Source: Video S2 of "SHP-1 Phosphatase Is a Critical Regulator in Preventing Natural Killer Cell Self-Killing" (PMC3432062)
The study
The authors use lentiviral shRNA to lower SHP-1 in primary NK cells from the spleens of C57BL/6NCrl mice, and test what this does to cell behaviour, including with a live imaging assay for NK cytotoxicity in culture.

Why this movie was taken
It belongs to the set that validates the imaging assay. It is the NK-cells-only control: untransduced, unlabelled primary NK cells, with no target cells added, in Hanks buffered salt solution with 10% FCS and 50 U/ml IL-2. The dye 7AAD is in the medium; it enters dying cells and stains their nuclei red. No green cell tracker is used here. The view is a single greyscale panel, on which any 7AAD signal would appear red. 10X objective, Zeiss Observer 710 station, cells kept at 37°C, one image every 25 s according to the caption (another passage says 4 per minute), for up to 5 h; the exact length of this clip is not stated. No clock or scale bar.

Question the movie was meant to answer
When NK cells are imaged alone under these conditions, how do they behave towards each other, and do any take up 7AAD over time?

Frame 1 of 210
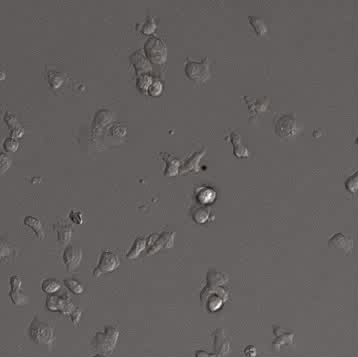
These are primary mouse spleen NK cells kept active by IL-2, lymphocytes that crawl over a surface and probe whatever they touch. In other work, NK cells adhere through integrins such as LFA-1, and activating receptors can then drive release of perforin and granzymes onto the partner. Inhibitory receptors, including Ly49s that bind self MHC class I, oppose this by recruiting SHP-1. These cells are untransduced, so SHP-1 should be at its normal level. With no targets present, the movie asks whether NK cells touch one another harmlessly or kill one another, and how many die anyway. 7AAD reports this because intact membranes exclude it.

At the start the population is mostly intact and looks primed to move. Many cells are elongated or carry a narrow tail, as the pear-shaped cell in the close-up does, which suggests a front-rear polarity typical of crawling lymphocytes. Others are broadly flattened, and a few are round and refractile, probably weakly attached, though stress or division could look similar. Many already touch in pairs and small clusters, but one frame cannot separate brief contact from stable adhesion. No 7AAD-positive nucleus is evident. A few small, shrunken, dark-edged bodies and fragments may be remnants of earlier death.

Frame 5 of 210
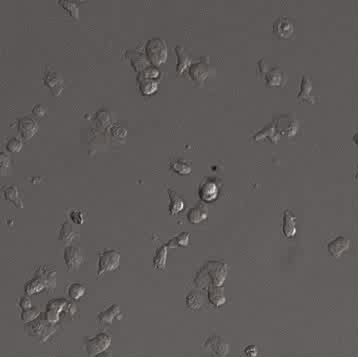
The NK cells now show that they are sampling one another, while medium flow moves the poorly attached ones. One spindle-shaped cell near the top right travels about four body lengths in a straight line, tumbling as it goes, in the direction that small free bodies drift. It is therefore probably carried by flow, and its speed, nearly a body length per frame, is not a crawling speed.

Many contacts are brief. In the close-up, one member of the three-cell chain detaches, rounds up and reaches the cluster below, while its former partners reorient and stay joined by a thin bridge. Another touching pair separates intact, and a cell leaves the upper cluster to touch a neighbour. This probably reflects integrin adhesion without a lasting lytic synapse, though inhibitory signalling cannot be seen here.

Several flattened cells barely travel, so motility varies. The refractile cell in the lower cluster appears to have flattened, supporting weak attachment earlier. No 7AAD uptake is evident, but death could lag behind contact.

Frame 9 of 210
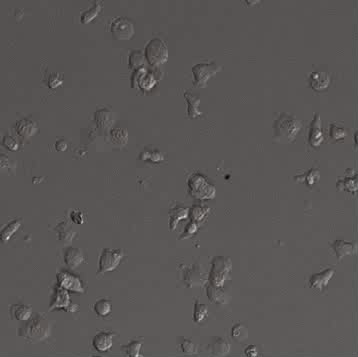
The NK cells keep making and breaking contacts without visible injury to either partner. In the close-up, the bridged pair separates: one cell joins the two above and stays in a three-cell group, while the other brushes a flattened cell below and moves on. Near the top right, two elongated cells meet, travel together and part again; below them, another cell pulls away from a flattened neighbour that stays put. This fits integrin contacts that form and release, though other pairings persist.

Several rounded cells glide nearly a body length per frame in the diagonal direction taken by small free bodies and, more slowly, by a dark particle. They are carried by flow where attachment is poor. The two elongated cells travel this way as well, so flow may have brought them together, whereas the spread cells hold their places against it.

The refractile central cell now appears as two apposed bodies. Cytokinesis is possible in IL-2-fed cells, but a partner emerging from beneath would look similar.

No clear 7AAD uptake follows these contacts yet.

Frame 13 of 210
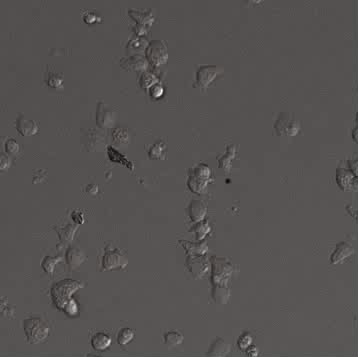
The NK cells are gathering into longer chains, and close contact still causes no visible lysis. In the close-up, two elongated cells at lower left pile together; one becomes round and strongly refractile, probably lifted onto its neighbour, then dims again beside a crescent-shaped partner. That reversal fits climbing and reattachment better than death, and neither takes up visible 7AAD. Near the centre, a spiky cell leaves its cluster and lands on the flattened cell below, while the cluster above the chain keeps its two apposed bodies, so division is still unresolved.

At the top, a newly entered cell touches the cell with the bright inclusion, which has itself moved onto the neighbouring group. Well-spread cells stay put and act as anchors, probably through integrin adhesion. Several cells moving freely share the diagonal drift of a small round body, so some encounters may be delivered by flow rather than sought by crawling.

The dark, rough body beside the flattened cells arrives abruptly and is probably settled debris, not a dying NK cell.

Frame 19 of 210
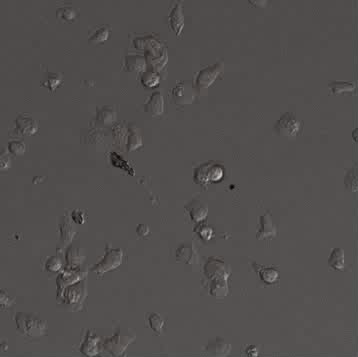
The NK cells are dismantling the chains they had just built, and partners come away with no visible injury. In the close-up, the spiky cell in the lower chain crawls across its flattened neighbours, stretches out, then pulls free as a compact refractile body with a short tail. That fits front protrusion followed by myosin-driven detachment of the rear. The flattened cells it crossed remain intact and adherent.

Another cell crawls toward the flattened group, elongates against the debris and settles beside that group. It travels against the drift of the small round body, so active motility, not only flow, brings cells together. Near the bottom, two round, refractile cells become flattened and irregular, showing again that rounding can be reversible.

The central pair swings around but stays joined, one member round and refractile, the other flatter and textured. That inequality weakens my cytokinesis reading and favours a cell perched on a partner.

No clear 7AAD-positive nucleus is visible, though delayed death remains possible.

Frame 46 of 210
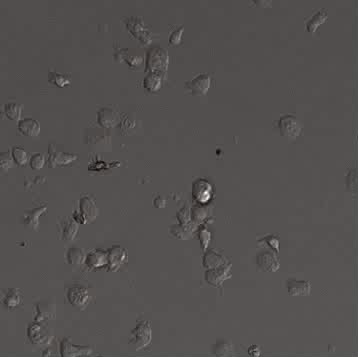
The NK cells keep exchanging partners, and they now also exert force on objects around them. Near the dark debris, elongated cells press against it and stretch along it while it turns and shifts down by about one and a half cell lengths. The small dark particle is by then creeping back upward, so cells are probably pushing or towing the debris with integrin-linked actomyosin forces. When the cells let go, the debris rises again with little or no cell contact as the upward drift strengthens, so flow explains that return.

At the centre, an elongated cell moves up from below and joins a growing cluster; it changes shape on the way, so it probably crawls, though the drift runs in its direction. A pear-shaped cell now links the cluster to the pair beneath. Elsewhere the lower-left chain rearranges, leaving two apposed cells and a separate granular one, and the upper cluster sheds cells.

The central pair collapses into one round, refractile outline and settles against the cluster. This further weakens my cytokinesis reading and suggests stacking, though the partner's fate is hidden. Its prolonged rounding could mean poor adhesion or stress, but no 7AAD uptake is visible in it or in the contacting cells.

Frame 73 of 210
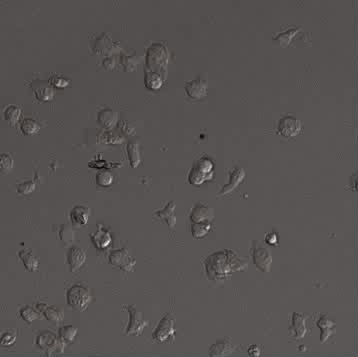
The NK cells keep remodelling their contacts while flow continues around them. The dark particle comes to rest early in this interval and has probably stuck to the surface, because small free bodies still stream upward past it. Upward travel alone is therefore poor evidence of crawling; reshaping, sideways movement and partner swaps show the cells' own activity better.

The central chain briefly lengthens until it reaches the pair below, then breaks. It leaves two apposed cells, while the lower pair becomes a compact, multicellular aggregate, probably held by integrin adhesion. In the refractile pair, two bodies reappear, overlap again, then separate in outline as the pair leaves the chain. The hidden partner therefore persisted, which supports stacking over cytokinesis or lysis.

At right, the elongated cell touching a flattened neighbour becomes small, round and refractile. Loss of adhesion or early injury could explain this, but no distinct 7AAD-positive nucleus appears there or among the clustered cells.

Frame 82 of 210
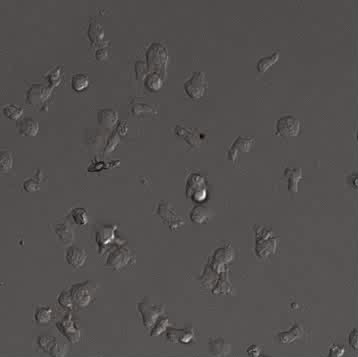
Flow and crawling act together on the NK cells. The round cell beside the debris comes loose and travels upward toward the upper-left pair at a steady rate, without changing shape, in the direction small free bodies drift. It is probably carried passively after losing adhesion.

Active movement is clearer in the central chain, where the lower cell flattens, slides sideways beneath its round partner and pulls away, leaving both intact. The refractile pair moves down against the drift, briefly overlapping, to reach that abandoned partner. The compact aggregate opens into at least three distinguishable cells, so its adhesions remain dynamic.

At right, the small refractile cell extends and becomes irregular against its flattened neighbour, favouring temporary de-adhesion over injury. No distinct 7AAD-positive nucleus appears after these contacts.

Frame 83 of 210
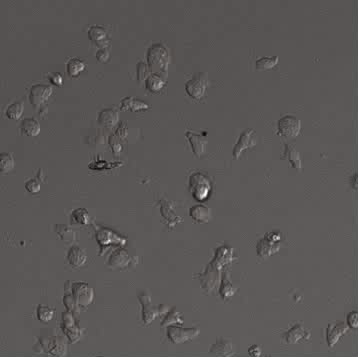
The NK cells are reshaping quickly within this single interval, as actin-driven protrusion and adhesion turn over. Beside the dark particle, a ragged cell becomes triangular and extends a thin process to the particle, which barely moves, so the cell is probably anchored or probing there. At the lower left of centre, a refractile cell stretches over its flattened neighbour and sends a narrow process toward the round cell above. At the lower right, a compact cell elongates to reach a round one.

Other cells retract: one member of the right-hand pair and the irregular upper-left cell both become small and refractile, consistent with reversible loss of adhesion.

The round cell that left the debris passes the upper-left pair and becomes slightly lobed. It keeps the steady pace of about one cell diameter per frame that it has had since it came loose, so flow still explains its travel without crawling. No distinct 7AAD-positive nucleus appears, and the refractile stacked pair remains intact.

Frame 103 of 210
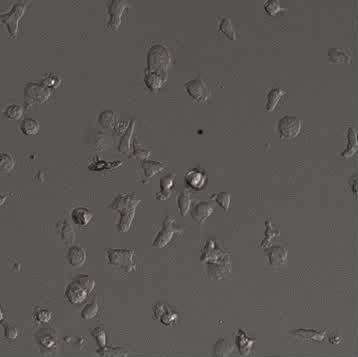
The NK cells are running through rapid cycles of encounter and release, with the well-spread cells serving as stationary hubs. In the close-up, the refractile cell spreads above its flattened neighbour and a third cell joins below; this chain then splits, leaving the flattened cell intact while the third crawls away. The round central cell is visited from below, briefly becomes part of a line linking the refractile pair to the lower aggregate, and is then released. At right, a roving cell presses against the round spread cell for about five frames, then frees itself and crawls off looking intact. This fits integrin adhesion turning over quickly under actomyosin traction.

Contacts also differ in lifetime: the large upper cell keeps its round partner throughout as a slim third cell departs. Neither partner visibly lyses, so even longer contact seems tolerated, perhaps through inhibitory signalling.

The cell on the dark particle soon leaves it behind, so it was probing, not anchored. The refractile pair again looks like one round outline. Its fate is unclear, but no persistent 7AAD-positive nucleus appears there or elsewhere.

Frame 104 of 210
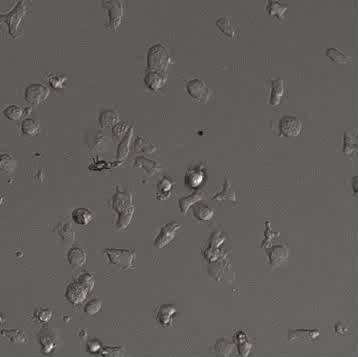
The NK cells mostly change shape in place during this single interval, so protrusion and retraction are running faster than net travel. Small free bodies still drift upward while the spread cells hold position, which implies that adhesion resists the flow.

Beneath the refractile pair, the upright cell swings into a bent, two-ended shape that reaches toward the refractile body and lies against its round neighbour. The wedge-shaped cell beside them draws out into three thin processes, probably protrusions and retraction fibres probing or holding the surface. In the lower aggregate, one member elongates upward while its flattened partner stays spread.

Release continues too: at upper left, the refractile cell pulls clear of its flattened neighbour, and both remain intact. Near the bottom, two apposed bodies now overlap in a single compact outline, more like one cell climbing onto another than fusion or engulfment. The large upper cell keeps its round partner. No 7AAD-positive nucleus appears, though one interval is too short to exclude delayed killing.

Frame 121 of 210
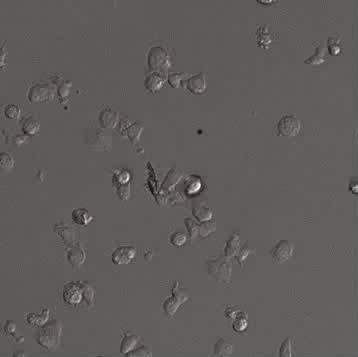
The NK cells are towing as well as crawling, and one of them begins to break up. The debris swings upright and travels sideways and somewhat down, against the upward drift, with cells attached to its end, until it lies beside the refractile pair. The stuck dark particle stays put, so integrin-linked actomyosin traction is a likely cause. A round cell shed from the lower-left pair instead glides diagonally alongside a small free body, then stalls by the three-cell group at the centre, probably carried by flow and perhaps caught by adhesion.

At upper right, the cell that had pressed against the round spread neighbour crawls away alone, stops, and from about frame 117 its outline breaks into small lumps. Nothing touches it at that moment. Apoptotic blebbing or vigorous ruffling could look like this, and its earlier contact leaves a delayed injury possible.

Other contacts still turn over without lysis. A slim cell leaves the debris group and now bridges the large upper cell's long-lived pair to another round cell. A different rover touches the right-hand spread cell, then leaves it intact. Two bodies reappear inside the refractile outline before overlapping again, which supports stacking over lysis or engulfment. No 7AAD-positive nucleus is evident.

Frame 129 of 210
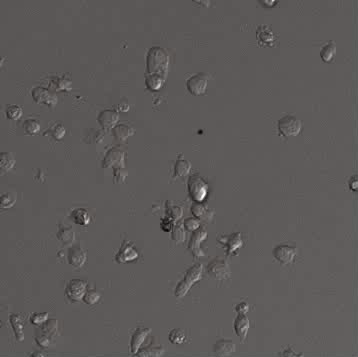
The NK cells are packing into a larger aggregate at the centre while others leave their contacts. The debris is hauled further down, against the steady upward drift of a small free body, until its attached cells meet the round cell and the three-cell group. This strengthens the case for integrin-linked actomyosin towing. One slim cell lets go of the debris early, crawls clear and rounds up.

Around this aggregate, the pair to its upper left stretches out and climbs to join the group above. The cells on the lower flattened cell pull away, one becoming spiky, and leave that hub spread and intact. At the top, the slim bridging cell leaves and changes shape as it goes, so it is probably crawling with the flow. The large upper cell keeps its partner.

The refractile pair lengthens into a flatter upper body and a bright lower one, again supporting stacking. At upper right, the lumpy cell stays where it stopped and becomes a rounded body ringed by small beads. The lumps persist, which favours apoptotic blebbing over ruffling. No distinct 7AAD-positive nucleus appears, so crowding has not yet visibly caused killing.

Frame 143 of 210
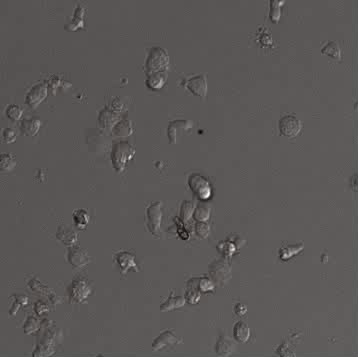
The NK cells loosen part of the central aggregate and rebuild a chain around the spread hub they had just left. One elongated cell sweeps beneath the debris, stretches away and detaches intact. Others pack into a compact group beneath the refractile pair, so the packing I described was partly transient. The debris rotates, probably under continuing cell traction.

Below, the long two-lobed cell shortens, then reaches toward the hub with a thin process and joins it. A round, granular cell drifts up from below at a steady rate, docks beneath it and stays. Another cell then crawls in to join them, and the spiky cell returns to the hub's upper edge. Flow therefore delivers one member, while integrin adhesion and actomyosin traction probably hold and rearrange the chain.

The refractile pair tilts into two distinct bodies, again favouring stacking, and the large upper cell keeps its partner. At upper right, the beaded cell has not moved or smoothed out, and its compact body stays ringed by tiny beads. This favours apoptosis; in other work, dying leukocytes bleb and some then extend beaded protrusions (PMC4490561). No distinct 7AAD-positive nucleus appears, but early apoptosis can still exclude 7AAD.

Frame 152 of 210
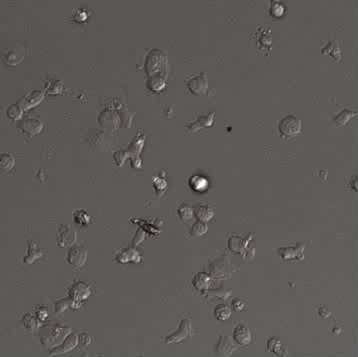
The NK cells pull their surroundings apart, and one of them sets the dark particle moving. The particle stays fixed until the bent cell beside it extends and touches it, then slides sideways ahead of that cell, across the upward drift of small free bodies. The cell probably pushed or pulled it loose, which supports my view that it was stuck. By the end of the interval the cell has shortened and the particle has moved on without it, so flow probably carries it from there.

Attached cells also haul the debris steadily away from the central group, leaving three rounded cells in contact. The elongated cell grips its upper end, pulls off and becomes small and refractile; another now bridges it to a cell below. Integrin adhesion coupled to actomyosin would explain both grip and release.

The hub chain stretches, then thins as its upper cells break away, with the hub still spread. The large cell keeps its partner; the refractile pair closes into one outline again. The beaded cell's beads spread into a wider ring around its small body, which favours apoptotic fragmentation. No distinct 7AAD-positive nucleus appears.

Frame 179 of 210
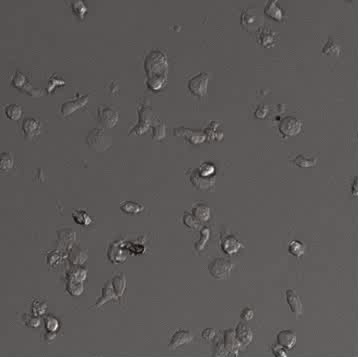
The long-refractile NK cell pair finally resolves. The outline first shows two bright bodies, closes again, then widens as one cell spreads on the surface with the smaller, refractile partner riding on it. This strongly supports stacking, and such spreading needs working actin and adhesion, so that cell is evidently alive.

Other cells exchange partners quickly. The cell that had let go of the debris elongates, crawls up to the upper cluster and joins it; a slim cell later leaves that group sideways and meets the bent cell. One cell leaves the three-cell group. A round cell then glides in from the left, unchanged in shape, and elongates only when it nears the remaining two. Flow now runs mainly toward the right, so it was probably carried there and then attached. Cells still press against the debris, now nearly stationary, while the hub stays spread.

The large upper cell keeps its partner. The beaded cell's beads now lie closer to its body. A second lumpy cell is carried in and lodges against the lower-left chain, and a cell in the group below becomes lumpy too; rough outlines like these could be blebbing or ruffling. No distinct 7AAD-positive nucleus appears.

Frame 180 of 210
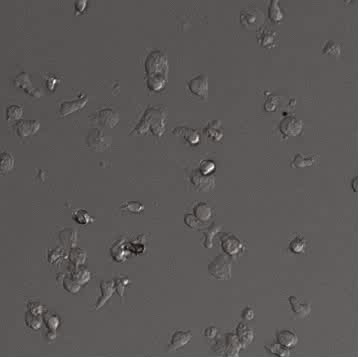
The NK cells are reshaping faster than they travel, as protrusion and adhesion turn over within this single interval. Below the three-cell group's remaining pair, the slim cell changes from a smooth rod to a forked shape and extends toward the round cell beside it, a likely actin-driven switch in the partner being probed. Between the large upper cell and the stacked pair, a slanted cell presses against its neighbour until their outlines merge, while another cell shortens and lets go of its granular partner. At lower right, an elongated cell bends into two lobes, and a refractile cell flattens beside its round partner.

The dark particle, a neighbouring small body and a round cell shift together up and to the right. This favours flow as the particle's current driver and suggests that the cell is passively carried too.

The rider stays refractile on its spread partner, the large upper cell keeps its companion, and the beaded cell barely changes. No distinct 7AAD-positive nucleus appears, though one interval cannot exclude delayed death.

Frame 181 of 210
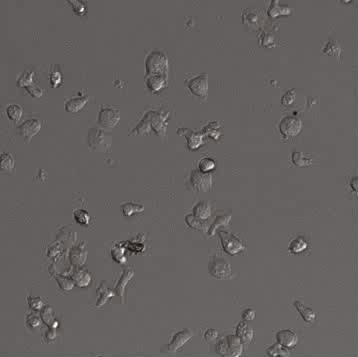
The NK cells again remodel faster than they travel, and they reform contacts almost as readily as they drop them. Below the central pair, the forked slim cell stretches into a bent rod and moves up beside the pair's spreading lower member. The round cell it had been reaching toward tapers in its direction and draws clear of the flattened cell below, probably through local actin protrusion, while that flattened cell stays intact. The spindle cell above the debris swaps a thin process on one side for a broader one on the other, suggesting a switch of polarity.

The cell that had released its granular partner touches it again, so that separation was brief. The round cell beside the dark particle moves sideways with it and a small body, but farther than the particle does; uneven flow or some crawling could explain this.

The rider stays on its partner and the large upper cell keeps its companion. No distinct 7AAD-positive nucleus appears.

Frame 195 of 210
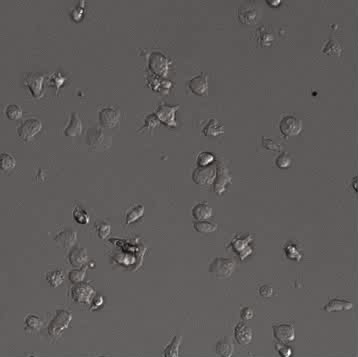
The NK cells show directed crawling and one abrupt change that could be early injury. The spindle cell below the debris leaves its neighbour, moves up with a trailing tail and curls around the debris end, as expected of front protrusion with rear contraction. The forked cell drops its granular partner again, travels down against the drift and flattens beside the stacked pair, whose rider shifts around its spread partner but stays refractile. The slim cell leaves the central pair, rounds up and reaches another cell toward the right. It keeps pace with small free bodies going the same way, so after detaching it is probably carried by flow.

The large upper cell's long-lived companion stays smooth until frame 192, then turns ragged and lumpy within one interval, just as a cell below reaches up to it. Apoptotic blebbing or vigorous ruffling could produce this, and timing alone does not show killing. The large cell has meanwhile rounded up and remains intact, with small processes fringing one side. No distinct 7AAD-positive nucleus appears, which leaves early apoptosis possible.

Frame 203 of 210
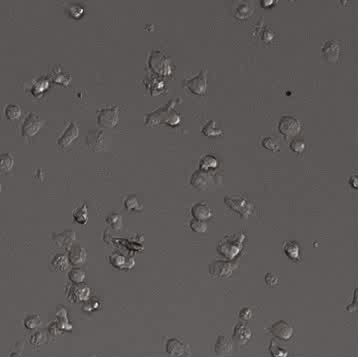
The NK cells keep releasing partners intact, most clearly where the forked cell leaves the stacked pair. It crawls downward while a thin tail stays attached, then frees that tail and spreads beside the two-cell group below, as expected of front adhesion followed by rear detachment. The rider stays refractile but gains a ragged edge against its thinner, broader partner, perhaps as it begins to grip or probe.

Other contacts form as quickly. A ragged cell at lower right stretches over its flattened neighbour, which remains spread. The spindle-shaped cell above the debris rounds up, turns refractile, then flattens again, so this rounding was reversible.

The large upper cell's companion stays lumpy. A strand briefly joins it to the cell below, then disappears, but I cannot tell which cell made it. Such quick shape change fits ruffling or probing, while apoptotic blebbing remains possible. The beaded cell is now a small, rounded body with beads to one side, as expected late in apoptosis. No distinct 7AAD-positive nucleus appears.

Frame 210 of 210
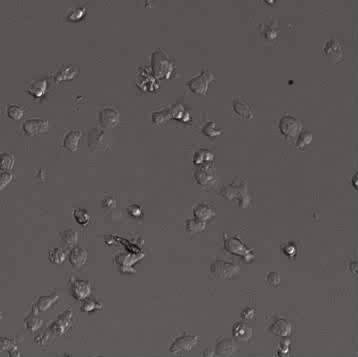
The NK cells end the clip still exchanging partners, while one more cell now looks likely to be dying. The large upper cell's companion breaks up progressively into a rosette of bead-like lumps, and they do not smooth out again. This favours apoptotic blebbing over the ruffling I considered, although the cause is unknown. The large cell it touches remains intact, though lumpy along its lower edge.

Elsewhere, a small cell beside the right-hand pair elongates and crawls clear. A cell leaves the lower-left chain and travels down, against the earlier drift, to join another. The ragged cell at lower right slides off its flattened neighbour, which remains spread. In the stacked pair, the spread partner retracts into a compact body beneath its refractile rider, probably through actomyosin contraction.

No distinct 7AAD-positive nucleus appears. Most visible contacts are therefore tolerated. The beaded cell has shrunk to a small remnant and is probably apoptotic as well, but apoptosis can precede dye entry, so neither death is confirmed.

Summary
IL-2-fed NK cells behave as motile samplers: they protrude, adhere, briefly hold a neighbour, then contract and release it, probably through integrins coupled to actomyosin. Times assume 25 s per frame; sister movies with a visible clock run at about 61 s per frame, so the clip may be longer. The fastest straight travel is flow, not crawling: drifting cells move with free bodies, first diagonally, then upward, later toward the right. Spread cells resist it. By frame 46 (about 19 min) cells have built and dismantled several chains and moved debris. Through frame 104 (43 min), contacts form and break around the spread hubs. Around frames 104–152 (43–63 min), cells tow debris against the flow, and a central aggregate forms and loosens. From about frame 117 (48 min), a lone cell at upper right turns lumpy, then beaded, and shrinks. At frame 179 (74 min), the long-refractile pair is clearly two stacked cells. Between frames 192 and 193 (80 min), the large upper cell's long-standing companion becomes lumpy; by frame 210 (87 min) it is a beaded rosette. Both are probably apoptotic.

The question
The movie answers partly. The NK cells touch, climb over and leave one another repeatedly, and most partners remain intact (frames 5–19, 46, 104, 152, 203). Lasting contact is also mostly tolerated: the large upper cell's companion looks intact in frames 46, 104 and 179. No 7AAD-positive nucleus is detectable in any frame, although the dye is plain in the YAC-1 killing movie of the same set. That negative is limited: the beaded cell stays dye-free for over 90 frames after breaking up, small shrunken bodies are also unstained, and this clip has no stained cell to prove that the channel works here. Death, or even occasional fratricide, therefore cannot be excluded. Nothing shows receptor or SHP-1 activity, so the movie cannot explain the tolerance.

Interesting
1. Two cells break up without dye uptake. The beaded cell was alone when it began, about 16 frames after leaving a neighbour it had pressed against; the companion began in prolonged contact, as a third cell reached it. Apoptosis is likely in both; fratricide is a guess. Two cells in the lower-left group also look lumpy for a time (about frames 164–195), so a rough outline alone does not prove death. Annexin V or caspase-3/7 imaging, longer recording, and perforin-deficient or concanamycin A-treated cells would test it.

2. Some cells stay spread in place (the large upper cell and the right-hand cell, frames 46–210) while others roam or drift. I am confident of the difference, but not of its cause: activation state, maturity or non-NK contaminants. Flow-free chambers, tracking, then NK1.1/NKp46, CD11b/CD27 and myeloid staining would help.

3. A refractile cell rides on a partner for a long time without visible lysis (clear at frame 179). Stacking is fairly certain; whether the rider adheres poorly or prefers cells is unknown. Confocal imaging with membrane dyes, LFA-1 blockade and ICAM-1-coated surfaces would separate these.

